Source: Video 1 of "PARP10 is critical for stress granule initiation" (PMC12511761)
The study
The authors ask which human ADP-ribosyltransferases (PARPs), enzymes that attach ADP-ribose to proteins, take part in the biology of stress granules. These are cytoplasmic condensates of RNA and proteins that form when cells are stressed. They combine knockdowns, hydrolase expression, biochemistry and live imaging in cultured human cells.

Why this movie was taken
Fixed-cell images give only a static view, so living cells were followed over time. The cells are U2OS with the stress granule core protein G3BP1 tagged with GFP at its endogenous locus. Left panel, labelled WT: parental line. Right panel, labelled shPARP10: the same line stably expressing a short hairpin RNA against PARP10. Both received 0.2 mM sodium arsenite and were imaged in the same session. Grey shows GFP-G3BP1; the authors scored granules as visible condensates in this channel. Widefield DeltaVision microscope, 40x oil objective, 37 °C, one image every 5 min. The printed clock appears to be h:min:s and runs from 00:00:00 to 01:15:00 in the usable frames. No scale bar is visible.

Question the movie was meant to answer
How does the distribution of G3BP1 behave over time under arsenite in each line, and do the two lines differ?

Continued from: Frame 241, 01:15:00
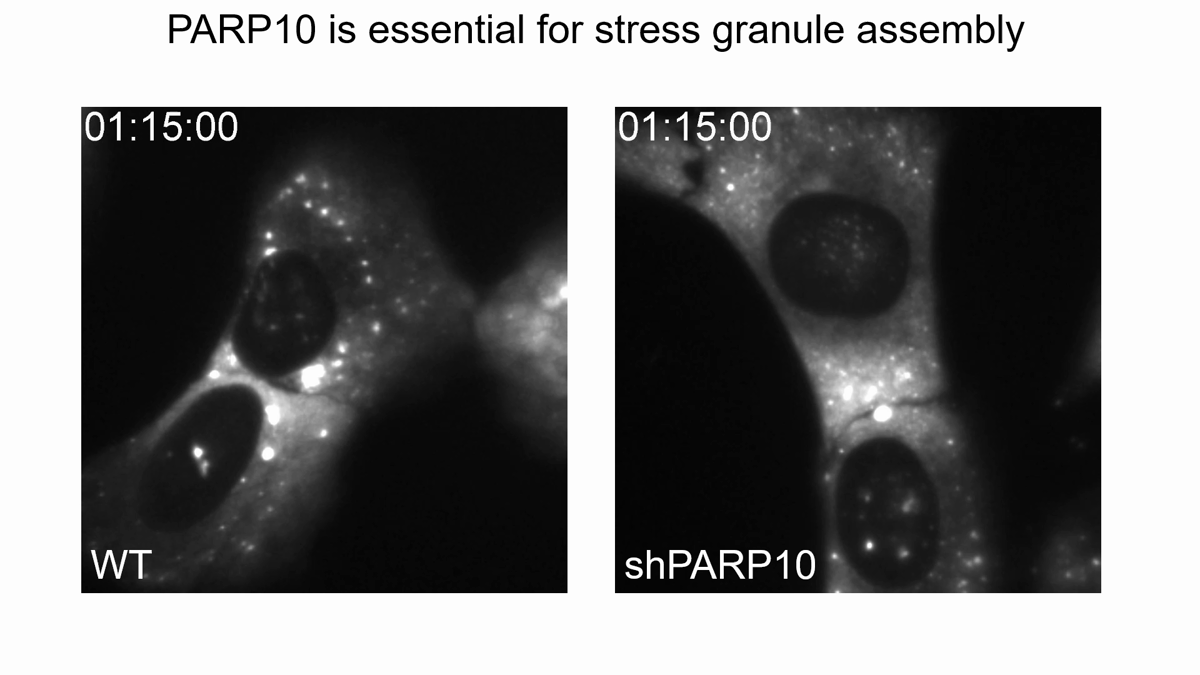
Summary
Arsenite, in other work, activates HRI, which phosphorylates eIF2α and stalls translation initiation (PMC5344523). Ribosomes run off, and G3BP1 crosslinks the exposed mRNA into condensates once a threshold is passed. Here GFP-G3BP1 begins dispersed in both lines and shows no clear granules through 10 min. The upper WT cell becomes grainy at 15 min and has discrete granules by 25 min. The lower WT cell and the lower shPARP10 cell are faintly speckled at 25 min and have discrete granules by 35 min, fewer and fainter in the latter. From 45 to 55 min granules coarsen, and a lobed body in the lower shPARP10 cell rounds up, as fusing liquid droplets would. The upper shPARP10 cytoplasm stays without clear granules until specks appear at 60–65 min, then has them by 70–75 min, about 45 min behind the first WT cell. Assembly is therefore staggered between cells, while growth, once begun, looks similar. Nuclear G3BP1 foci strengthen over the same period. No granules visibly dissolve as a population, so recovery was not sampled. Translation and eIF2α phosphorylation were not measured.

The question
Partly. G3BP1 moves from a dispersed state (0 min) into granules that grow and persist (75 min) in both lines. The lines differ most at 35–55 min, when both main WT cells have granules but only one of two main shPARP10 cells does. By 75 min both have them, and a third, partly visible shPARP10 cell also shows compact bodies. The movie therefore fits delayed or weaker assembly in the knockdown, not a block. The printed title's "essential" is stronger than these cells show, although residual PARP10 could permit late assembly. The lower cells of the two lines respond at similar times, and the two main WT cells differ by about 10 min, so cell-to-cell variation remains a serious alternative. The third cell in each panel drifts into view and cannot be timed.

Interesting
1. Large granules gather beside cell–cell boundaries in both lines (55 and 75 min). Thick perinuclear cytoplasm, or transport toward a microtubule-organizing centre, could favour fusion there; in HeLa cells, arsenite granules coalesce near the nucleus only with intact microtubules (PMC3216988). The pattern is clear, the cause uncertain. Z-stacks with a centrosome marker, and nocodazole, would test this.

2. The upper shPARP10 cytoplasm is bright yet condenses last. If brightness reflects concentration rather than thickness, G3BP1 abundance is not limiting, and exposed mRNA or network cohesion may be. Slower ribosome run-off alone can hinder arsenite granules (PMC2848580). Confidence is low. Confocal concentration measurements, puromycin labelling and phospho-eIF2α staining, matched to onset in single cells with PARP10 rescue, would separate these.

3. G3BP1 signal also builds up in or over the nuclei. The brightest focus in the lower shPARP10 nucleus grows more than fourfold from 0 to 40 min without narrowing enough for refocusing to explain it, and the WT pair strengthens within 10 min. Both upper nuclei, nearly smooth at first, gain fine specks: by 15–20 min in WT and from 40 min in shPARP10, some 20 min before that cell's first distinct cytoplasmic specks. The upper-nucleus specks could be nuclear G3BP1 assemblies, cytoplasmic clusters above or below the nucleus, or partly focus changes. I am confident they appear and the older foci grow, not what they are. Confocal stacks with nuclear envelope and nuclear-body markers, plus unstressed and untagged controls, would decide.

